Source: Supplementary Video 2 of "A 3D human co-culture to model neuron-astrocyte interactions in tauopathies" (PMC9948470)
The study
The authors set up a 100–200 µm thick culture in 96-well plates, in which neurons made from human induced pluripotent stem cells (by inducible Ngn2) are mixed with primary human fetal astrocytes in Geltrex matrix. They examine the cells by confocal, live and electron microscopy, and test whether tau pathology can be introduced in the neurons.

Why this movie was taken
It is part of the basic description of the culture. A 4-week-old co-culture was loaded with the calcium-sensitive dye Fluo-5 AM, which is not specific to one cell type, so neurons and astrocytes cannot be told apart by the dye alone. No tau manipulation or stimulus is described for this recording. Single panel; the colours are a heatmap of dye fluorescence (blue low, red high), reporting calcium. Live confocal imaging, 10× air objective, about 10 min; acquisition is given as 30 Hz, but the file has only about 485 distinct frames. Printed clock 00:00 to 10:01, read as min:s. Scale bar 50 µm.

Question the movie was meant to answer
Does the calcium signal in cells of the 3D co-culture change over time without stimulation, and if so, in which cells and with what time course?

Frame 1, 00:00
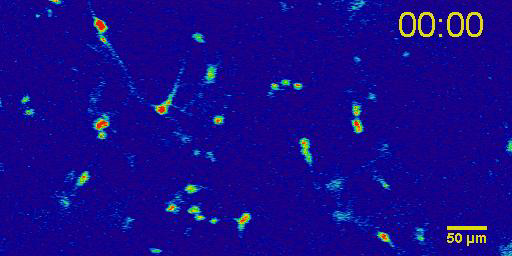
The culture is a resting human neural network in gel: Ngn2-induced neurons and fetal astrocytes grown together for four weeks in Geltrex. In such cultures, neurons typically admit calcium through voltage-gated channels and glutamate receptors when they fire, giving rises that start fast and decay over seconds. Astrocytes more often release it from the endoplasmic reticulum through IP3 receptors, giving slower waves lasting many seconds, although in striatal slices both cell types produced slow transients of similar length (PMC3893197). Fluo-5 binds calcium with fairly low affinity, so it favours sizeable rises. With no stimulus described, the recording asks whether either cell type generates such rises on its own.

At the start, cells differ widely in dye signal. A few compact somata, about 10–17 µm across, are strongly fluorescent. The upper-left cell and the soma left of centre extend long, thin processes and are probably neurons, though the dye cannot confirm it. Right of centre, a rounded soma continues into a tapering body, which could be its proximal dendrite or a second cell pressed against it. Other cells are dim and diffuse, either low in calcium or lying partly outside the optical section of this thick culture. A single frame cannot separate active calcium elevation from heavier dye loading, compartmentalised dye or a dying cell that has lost calcium control, so the bright somata serve only as a baseline; a rise and recovery would reveal signalling.

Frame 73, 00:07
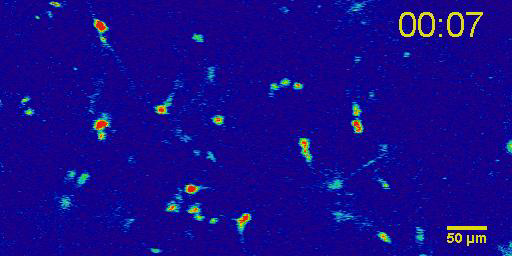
Individual cells are now changing their calcium on their own schedules, so the culture signals without a stimulus. The strongest event fills the soma left of centre and its thick process together: it climbs from the first image to a peak at 2-3 s and has lost more than half of its rise by 7 s. Calcium entry during a burst of firing, then clearance by plasma-membrane and ER pumps and by sodium-calcium exchange, would explain this, although store release could too. Its brightness at the start was therefore partly active calcium, not just dye loading.

Right of centre, the tapering body peaks at about 3 s while the rounded soma against it changes little; by 7 s the soma is rising as the body fades. Opposite changes suggest two cells in contact rather than one soma with its dendrite.

The lower-left cell peaks near 2 s and then declines, while its immediate neighbour climbs until about 6 s. The upper-central cell only declines, so its rise probably began before recording. The upper soma of the lower cluster rises from about 5 s and remains high at 7 s. Opposite changes in cells that stay in place argue against focus drift or bleaching, and the staggered timing against a network-wide burst. With images about 1 s apart, onset speed cannot separate neurons from astrocytes.

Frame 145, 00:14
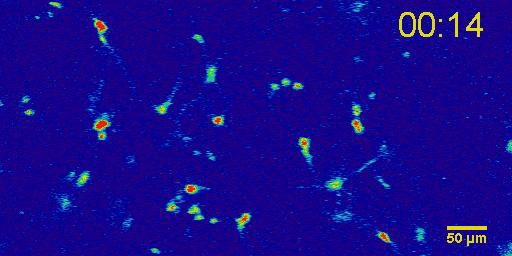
Neighbouring cells keep separate calcium schedules, still without a stimulus. The rounded soma right of centre jumps within about two seconds to a peak at 8-9 s, then falls only slowly through 14 s, while the tapering body against it keeps declining to a low level. A rapid rise and slower decay fits a burst of firing that admits calcium followed by pumping, and the divergence strengthens the view that these are two cells in contact.

The cell just beyond the tapering body takes a slower course: it is low until about 6 s, then builds over about five seconds to a plateau at 12-14 s, with a long, thin process more visible. Gradual store release in an astrocyte could do this, but so could sustained neuronal firing; following the neighbour's peak does not prove a connection.

The lower-left cell rises again between 10 and 12 s, an upper-central cell climbs from about 12 s, and a lower-right cell brightens at 14 s. The small soma right of the thick process rises from about 7 s and stays high. The soma left of centre finishes recovering by about 10 s, so its elevation was not lost calcium control. The upper soma of the lower cluster stays high, so its elevation lasts at least nine seconds.

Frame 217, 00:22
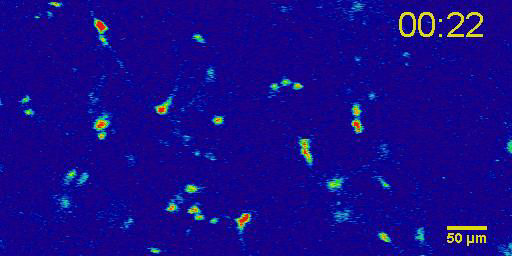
A new calcium event fills the soma left of centre and its neurites: it climbs from about 16 s, peaks at 19-20 s, then recovers. The thick process and finer branches brighten with the soma, as expected if firing opens voltage-gated channels throughout a neuron, though an astrocyte remains possible. The thin branches fade first, probably because their high surface-to-volume ratio speeds calcium clearance.

A fine line between this soma and the upper-left cell becomes visible at the same time. The part nearest the soma brightens and fades with it, so that part is probably its own neurite, while the upper-left cell's proximal process also peaks near 18 s. The two cells' processes may meet, but this does not prove a synapse.

The upper soma of the lower cluster falls after about 18 s, ending an elevation of roughly 14 s; recovery argues against lost calcium control. The lower-left cell declines as its immediate neighbour rises, so adjacent cells remain independent.

Right of centre, the tapering body rises again from about 17 s and peaks near 20-21 s while the rounded soma continues to fall or stays low. This repeated mismatch fits two cells in contact better than one neuron with local dendritic entry.

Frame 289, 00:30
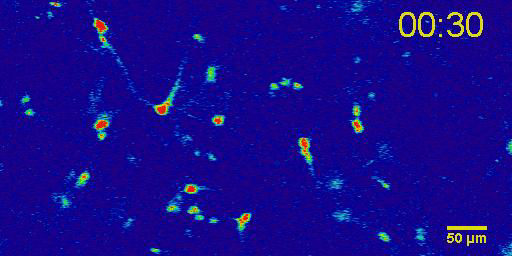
Several separated cells now raise calcium almost together, the first hint of coordination in the culture. The soma left of centre keeps recovering until about 28 s, then climbs within about two seconds, roughly 12 s after its last onset, and its thick process fills along its length. In the same window the rounded soma right of centre jumps at 28 s, and the upper soma of the lower cluster and a small soma right of the thick process also rise. Shared excitatory input could recruit such a subset, although chance overlap of independent rhythms is possible. The lower-left cell instead peaks near 25 s with its neighbour already falling, and the cell beyond the tapering body has dimmed, so this is not network-wide.

The fine line is already visible near the upper-left cell at 25-26 s, while the soma left of centre is low, so that part probably belongs to the upper-left cell. The remaining stretch fills only at about 29 s, with the soma. Two processes that meet or overlap would explain this, and the appearance of a complete line is not evidence of transmission.

The tapering body starts to rise only at 30 s, two seconds after the rounded soma against it. The order has reversed since their previous events, as expected if they are separate cells.

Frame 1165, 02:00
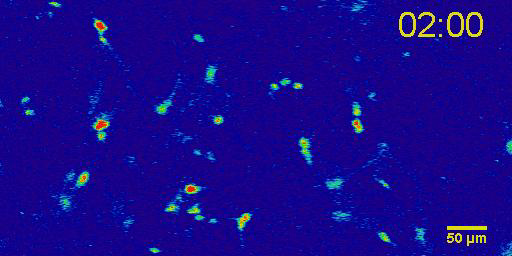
Ninety seconds on, the same cells still signal repeatedly without a stimulus, so this is lasting activity from which they recover. The soma left of centre has peaked near 00:52, 01:15, 01:34 and 01:50, recovering each time; in the last cycle it is low by 01:41-01:47, refills within about three seconds and is recovering by 01:56. The spacings of about 16-23 s exceed the earlier 12-17 s, so the rhythm is irregular, as expected if bursts depend on fluctuating synaptic input or on store refilling.

Right of centre, the tapering body is high at 01:33-01:38 and near 01:49, close to that soma's peaks, but it is already up at 01:45. The rounded soma against it is low at 01:34 and joins only the second event, from 01:46. Partial coordination is therefore possible, but the two contacting cells do not share it. The upper-left cell and tapering body both stay raised to about 01:52 and then fall by 01:57, which could reflect common input.

The cell beyond the tapering body brightens from about 01:50 along a long, thin process. The lower-left cell rises at 01:43-01:46 and 01:57-02:00, while the soma left of centre is low, so coordination remains selective.

A lower-right cell stays mostly high from 01:31 to 01:50, with a dip near 01:45, then recovers by 01:56. This prolonged signal could be astrocytic store release or sustained neuronal firing.

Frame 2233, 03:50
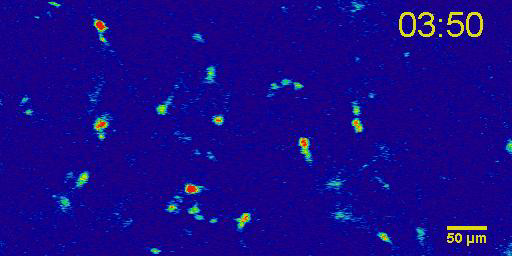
Nearly four minutes in, the network is still active without a stimulus, and cells from the first seconds still rise and recover. The soma left of centre and its thick process are high at 03:20, low at 03:28-03:33, high at 03:36-03:39 and low again by 03:47, a spacing of about 17 s.

Several cells peak in its troughs: the lower-left cell, the small soma right of the thick process and the upper-central cell brighten around 03:29-03:32, dim at 03:36, and recover to varying degrees by 03:43-03:47. They may follow it with a delay of seconds, perhaps as astrocytes responding to transmitter, or simply have similar rhythms. Direct inhibition seems less likely, since Ngn2 neurons are mostly glutamatergic.

Right of centre, the tapering body stays high from about 03:22 to 03:46 while the soma left of centre falls and refills, so my earlier suggestion of coordination between them now looks weaker. The rounded soma against it rises separately, with a double peak at 03:31-03:38, falls while the tapering body is still high, and peaks again at 03:49 as the body empties. A plateau of more than 20 s beside shorter events shows how differently two contacting cells can handle calcium; it could be prolonged firing or store release, so duration alone does not name the cell type.

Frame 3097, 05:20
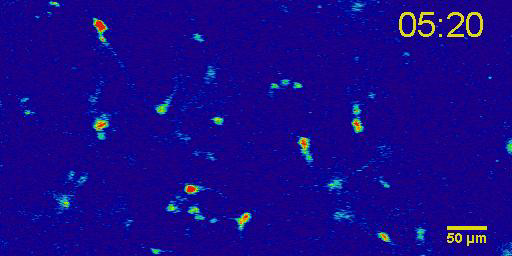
Past five minutes the culture still signals without a stimulus, and the two contacting cells right of centre again have offset events. The tapering body brightens at 04:58 and stays high to about 05:07. The rounded soma climbs later, from about 05:01, peaks at 05:05, and is still raised when the body has emptied by 05:11. One neuron with early synaptic entry into its dendrite could give this order alone, but the reversed order at other events fits two cells better.

The cell beyond the tapering body is high at 04:50-04:53, low while that body is up, and high again at 05:09-05:12 with its long process. A delayed astrocytic response is possible, but its first peak comes before the tapering body's event, so an independent rhythm explains the pattern as well.

The soma left of centre has one brief event at 04:57-04:58 and shows no comparable peak through 05:20, so its spacing of about 15-20 s is not a fixed rhythm. The small soma to its right is already rising at 04:56, before it, and has several peaks to 05:05; this gives no support to a delayed relationship. Most of these cells instead look like separate oscillators with similar periods.

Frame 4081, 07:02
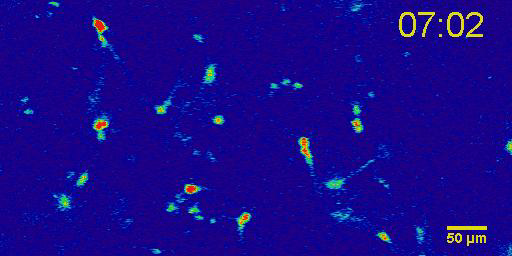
Seven minutes in, the culture's calcium signalling persists without a stimulus. The soma left of centre fills with its thick process at 06:32-06:36, is low by 06:41-06:44, high again at 06:46-06:51, and back to a low level by 07:00. Spacings since 05:24 run from about 13 to 22 s, suggesting a preferred but not fixed interval, perhaps set by how long firing and synaptic drive, or calcium stores, take to recover between events.

The upper-central cell peaks in that soma's trough from 06:55 to 07:02, and a fine process below it becomes visible at 06:55, but it also rises together with the soma at 06:34 and again at 06:43. A fixed astrocytic delay does not fit this; its own rhythm does. The lower-left cell is high with the soma at 06:45-06:48 and low at 06:54-06:59, which also weakens my earlier idea of a common delayed response.

The tapering body dips at 06:35 and 06:43 and is otherwise mostly elevated, while the rounded soma against it peaks in both of those intervals. The cell beyond dips at 06:43 and 06:55 and refills by 07:00 along its long process. Neighbouring cells thus still handle calcium separately.

A diffuse cell below the lower-left cell has brightened gradually, without discrete events. This could be a slow rise in resting calcium or a cell shifting into the optical section.

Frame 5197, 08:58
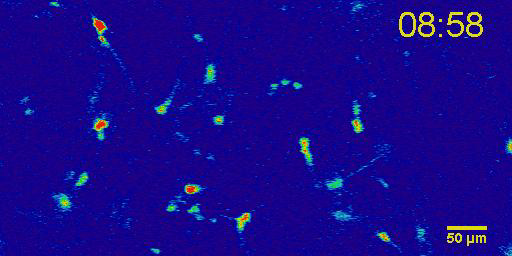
Nearly nine minutes in, the culture still signals unstimulated, and some cells now repeat calcium rises at similar times. The soma left of centre is high at 08:27-08:31, low by 08:36-08:40, high again at 08:44-08:48 and recovered by 08:53, close to its usual interval. The rounded soma right of centre and a lower-right cell are also raised near 08:28 and 08:46. That rounded soma peaked about 5 s after the soma left of centre near 07:40, but within about 4 s of it at the next four events. Shared excitatory input could hold them together; two rhythms of similar period drifting into step could do the same. The tapering body, in contact with the rounded soma, is high at 08:28 but falling at 08:46, and the small soma right of the thick process peaks at 08:32 and 08:45 and stays high to about 08:54, so coordination remains partial.

The upper-left cell's process is again visible towards the soma left of centre at 08:42-08:45, strongest as that soma is already rising. This does not show which cell leads, or that they are synaptically joined.

The upper-central cell is high later, at 08:33-08:41 and 08:46-08:49, with variable delay, so an astrocytic response and an independent rhythm both remain possible.

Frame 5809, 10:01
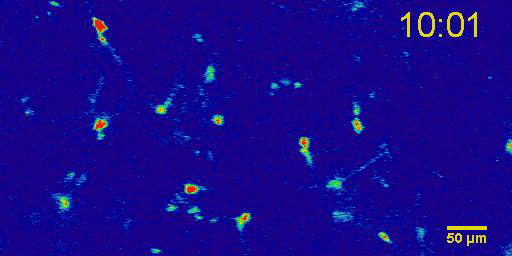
In its last half minute the culture still signals without a stimulus, so spontaneous activity lasts the full ten minutes. The soma left of centre climbs with its thick process from about 09:40 to a peak at 09:46, is low by 09:52, peaks again at 09:57-09:58 and is falling at 10:01. This shorter spacing of about 12 s fits irregular recurrent events, each cleared by calcium pumps.

The small soma to its right peaks near 09:50 and is rising again at 10:01, but in earlier cycles it rose before, with or well after that soma, so these two instances do not establish a delayed relationship. The upper-central cell builds to 09:43, before its supposed driver peaks, and rises again to 09:53 as that soma empties; a simple delayed astrocytic response looks unlikely.

The upper-left cell's process is visible towards the soma while it rises at 09:39-09:45, but less clearly at the 09:57 peak, so synaptic drive remains unproven.

The rounded soma right of centre is high at 09:37-09:43, starting in that soma's trough, and peaks again at about 10:00, while the tapering body against it stays low at the second event. Contacting cells are therefore still independent. The diffuse cell below the lower-left cell is now much brighter than at the start, while the row of three small somata has faded; calcium, dye loss or focus could underlie these slow changes. Timing alone still cannot assign cell type.

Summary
Four weeks into 3D co-culture, a sparse set of cells raises and clears calcium repeatedly for ten minutes with no described stimulus. The soma left of centre is high at 00:00, recovers, refills at 00:17 and 00:29, and is still cycling at 09:46 and 09:58. It has about 34 peaks, usually 15-21 s apart (range about 10-26 s). Soma and thick process fill together, which fits bursts of firing that open voltage-gated channels, followed by pumping and exchange; store release is an alternative. The lower-left, upper-central and right-of-centre cells cycle at similar intervals of about 15-18 s, but each on its own schedule. Some events form plateaus of 20 s or more (the tapering body, 03:22-03:46). Subsets sometimes rise together (00:28, 08:28, 08:46), but other cells remain steady or out of phase, so no network-wide burst was seen. Recovery after many events argues that these cells still control their calcium.

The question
The movie answers it partly. Calcium clearly changes without stimulation: the soma left of centre is high at 00:00 and low at 02:00, and cells around it change in other directions. Opposite changes in stationary cells make focus drift or bleaching poor explanations for the events, though both could contribute to slow drifts. Events rise within about 1-5 s and last from a few seconds to more than 20 s, recurring irregularly to 10:01. Which cells signal is answered by position and shape only. Cells with neurite-like processes are probably neurons, but the dye labels both types, and neither duration nor delay separated them. In human iPSC neuron-astrocyte cultures, tetrodotoxin stopped such oscillations (PMC5098163), whereas in striatal slices slow transients of about 18 s occurred in both cell types and did not need action potentials (PMC3893197). Images about 1 s apart are too slow to resolve single spikes.

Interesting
First, cells in contact signal independently. The rounded soma right of centre and the tapering body against it look like one neuron with a dendrite, but the body leads at 00:03 and 04:58, the soma leads at 00:28, and over ten minutes their signals are essentially uncorrelated (r about 0.07). They are probably two cells. Confidence is fairly high; a z-stack with cell-type labels would test it.

Second, coordination is weak and selective. The soma left of centre shows no consistent lead or lag with the small soma to its right or the upper-central cell, despite suggestive single pairs. The upper-left cell, the tapering body and the lower-right cell do tend to rise together (r about 0.35-0.41, more than time-shifted traces give by chance). Common input could explain this. The fine line joining the upper-left cell to the soma left of centre is probably two processes: its far part follows the upper-left cell and its near part the soma. Human iPSC-derived cortical neurons with human astrocytes synchronised by three to four weeks in another co-culture (PMC5098163), so this weak coupling may reflect sparse connections in gel, or many astrocytes among the cells seen. Confidence is low to moderate; paired recording and tetrodotoxin would test it.

Third, baselines shift over minutes. The upper soma of the lower cluster swings low repeatedly in the first two minutes, dips briefly at 03:33, then stays high. A diffuse cell below the lower-left cell brightens steadily from about 03:00, while the row of three small somata and two cells of the lower cluster fade smoothly. This could reflect changing drive or stores, dye loss in the fading cells, or slow focus changes. Confidence is low to moderate on the cause; a ratiometric indicator would separate these.

